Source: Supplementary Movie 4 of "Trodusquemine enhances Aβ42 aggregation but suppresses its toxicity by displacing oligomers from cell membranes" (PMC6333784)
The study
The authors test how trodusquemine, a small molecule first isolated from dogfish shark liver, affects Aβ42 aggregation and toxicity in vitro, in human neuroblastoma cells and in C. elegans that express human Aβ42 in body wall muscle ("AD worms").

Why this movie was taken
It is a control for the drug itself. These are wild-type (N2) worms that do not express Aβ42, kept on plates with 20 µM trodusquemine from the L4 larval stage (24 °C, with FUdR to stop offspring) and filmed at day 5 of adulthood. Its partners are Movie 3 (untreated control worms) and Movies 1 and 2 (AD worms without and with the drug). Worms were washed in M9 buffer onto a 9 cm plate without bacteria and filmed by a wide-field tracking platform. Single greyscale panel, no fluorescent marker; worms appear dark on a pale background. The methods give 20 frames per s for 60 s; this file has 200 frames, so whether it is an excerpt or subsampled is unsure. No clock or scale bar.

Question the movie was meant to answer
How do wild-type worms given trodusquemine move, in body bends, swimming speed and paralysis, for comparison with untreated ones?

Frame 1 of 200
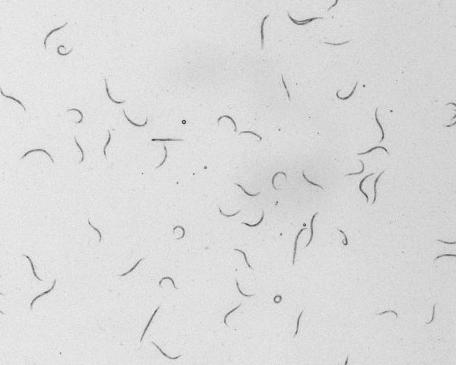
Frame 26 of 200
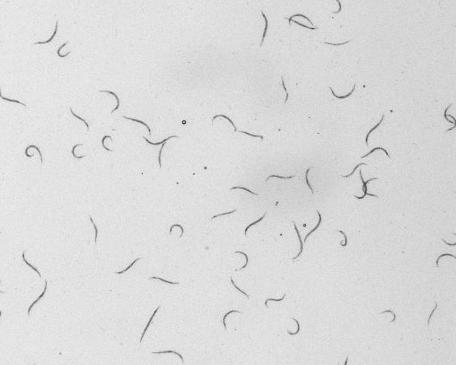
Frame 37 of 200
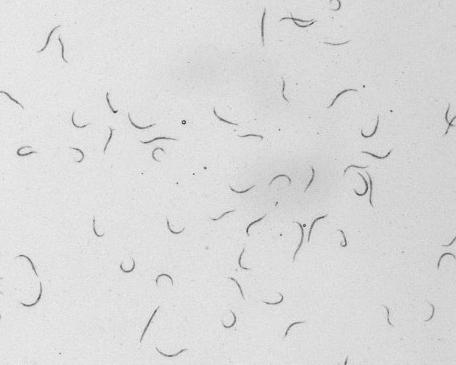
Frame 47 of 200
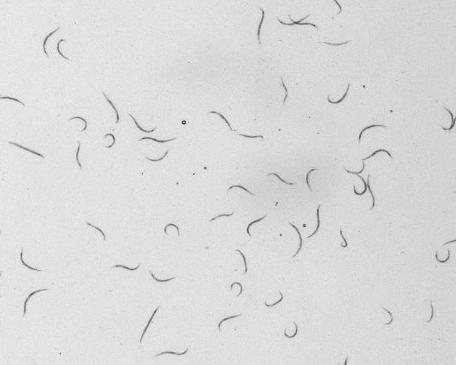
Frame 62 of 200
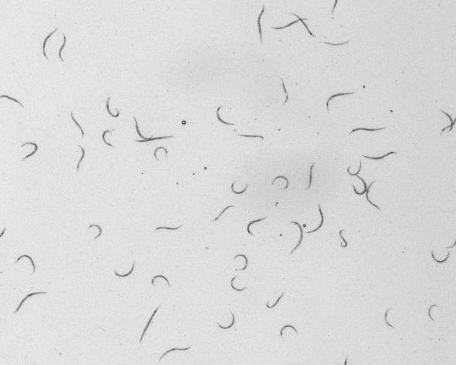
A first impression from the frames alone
One worm uses a shallow multi-bend, crawl-like gait and makes steady progress among C-shaped swimmers. Frames show this worm nearly always carrying more than one bend at once (S or wave shape), rarely a full C, while its neighbours make deep C bends. It advances steadily to the right by more than half a body length and recurs in the arched pose about every 21-23 frames in the sampled frames (near 26, 48, 69, 91, 154, 172, 194). Established knowledge: crawling has a shorter wavelength than swimming, and load shifts worms between gaits. Inference: it may touch the plate or lie in thinner liquid, or its circuit may be in a crawl-like or intermediate state. The notes treat swimming as making little net progress and do not mention this animal.

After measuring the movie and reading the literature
A wavier swimmer, but not a crawling worm
One worm of 25 measured carries nearly a full wave along its body instead of a deep C bend, but it slips through the liquid as much as the others and gains no more ground per stroke, so it is not crawling; why its wave is shorter was not tested.

Not testable here: whether this worm lay close to the plate or surface, or what its circuit was doing. There is no focus series. What can be tested is grip, because a crawler not only carries a shorter wave but is pushed forward by it.

The posture is real. Midlines were traced and curvature drawn over time. Of 25 worms with a regular rhythm, this one has the second shortest wave, 1.12 body lengths against a median of 2.69 in the other 24, and it holds it in all three stretches measured (1.21, 1.14, 1.10). Its ends stay further apart than in 23 of 24 others. Its local bending is mid-range; it looks flat because opposite bends cancel and it has little standing bias.

The progress is ordinary. It gains 0.07 body lengths per cycle, less than 16 of 24 others. It looks purposeful because it is steady: 0.74 body lengths overall.

The grip test went against crawling. From each worm's own shape changes I fitted the ratio of sideways to lengthwise drag. This worm gives 2.37 (2.13-2.56), lower than 20 of 23 others. No fitted worm, 0 of 24 in this movie and 0 of 19 in untreated Movie 3, reaches 6. With ratios of 10 to 40 the same wave would have carried it 0.32 to 0.68 body lengths per cycle. Synthetic gripping worms were recovered, so the test can find them. The model is approximate at this scale, so only comparisons count.

Several results cut against a plain account. The worm beats slower than 17 of 24 others, and than 10 of the 11 most regular, although wavier worms in this movie tend to beat faster. Short wave with slow beat is what mild extra load would do, so I give that about 15%; a normal neighbour little more than a body length away speaks against it. No untreated worm is as wavy (0 of 19); the nearest, at 1.34, resembles it for 128 frames and then changes. Body length may contribute, but that trend fails a stricter filter in Movie 4, and the waviest worm is short. Movies 1 and 2 gave 2 and 3 usable worms.

I therefore commit, at about 80%, to free swimming at the wavy end of individual variation, cause unknown.

The source paper scores only bends, speed and paralysis. The nearest paper, PMC4102393, already reports a striking diversity of swimming styles in uniform wild-type worms and scores body wave number. PMC4277086 puts waves longer than the body on the swimming side. What is left is one slip measurement on one worm.

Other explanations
(1) Crawling with grip on plate or film: about 2%. For: short wave, slower beat. Against: 94% slip, K at the low end (20 of 23 others higher), wavelength still longer than the body, whereas crawling is shorter (PMC4277086).
(2) Near the plate or liquid surface without grip, so somewhat higher viscous load: about 15% (raised after checking counts). For: load gradually shortens wavelength and lowers frequency (earlier work cited in PMC4277086), and this worm is both wavy and slower than most. Against: neighbour at 1.3 body lengths is normal; K not raised, though K does not measure total load. Not excluded.
(3) Crawl-like or intermediate circuit state: about 3%. For: wavy, slow and unusually steady. Against: intermediates exist. Untestable here.
(4) Trodusquemine: about 2%. Against: similar worm in untreated Movie 3; waves per body do not differ (median 0.41 in both, Mann-Whitney P = 0.81, 17 v 16 worms). One movie per condition; small effects on rare worms cannot be seen. The single most extreme pair (0.99 and 1.12 L) is in the drug movie.
(5) Body size: a possible contributor, not exclusive of the main reading. Length correlates with waves per body (0.43, P = 0.03 in Movie 4; 0.65, P = 0.003 in Movie 3), but with a stricter filter Movie 4 loses it (0.26, P = 0.32; Movie 3 0.55, P = 0.03). Worm 3 of Movie 4 is short (24 px) and the waviest.
(6) Artefact (drift, tracking, splice): rejected.

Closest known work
PMC4102393 (CeleST; opened), the nearest: genetically uniform wild-type worms swim with 'a striking diversity of styles'; all measures but wave rate are graded; body wave number is one of its ten measures and rises with age. Same: individual differences in waviness in liquid. Differs: no drag-model slip test. I did not see its individual wave-number plot, so that it contains a worm near 0.9 waves is inferred.
PMC4277086 (opened): low-viscosity swimming has wavelength longer than the body, crawling shorter; by that rule the target (1.12 L) swims. It cites both gradual and two-gait views.
PMC2430527 (opened, passages): worms in post arrays advance about a wavelength per cycle; ordinary swimming slips. Differs: engineered grip.
PMC10939432 (opened, passages): adult swimming mixes C- and S-shaped posture components.
PMC3403370 (not opened, abstract start): modelling of body shape effects; a lead only.
Left as new: only the per-worm slip measurement on this animal.

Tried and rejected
First lag-based wavelength wrapped for short waves and gave 2.54 L for the target; fixed with short body separations and checked on synthetic worms (0.65, 1.12, 2.5 returned as 0.65, 1.14, 2.48). Fourier wavelength over the whole track was 1.18, but Fourier periods failed for worms with drifting rhythm, so autocorrelation and a quality filter were used; this filter drops 19 of 44 tracked worms in Movie 4 and may favour steady swimmers. First segmentation run returned nothing and was rerun. The ranking loop in a check crashed; ranks were recomputed in a check. Waves per body against K: rho -0.33 (P = 0.11) in Movie 4 and -0.65 (P < 0.01) in Movie 3, i.e. wavier worms do not grip more. The nine worms with the longest apparent wavelengths are near-standing waves or changed direction and their exact values are unreliable.

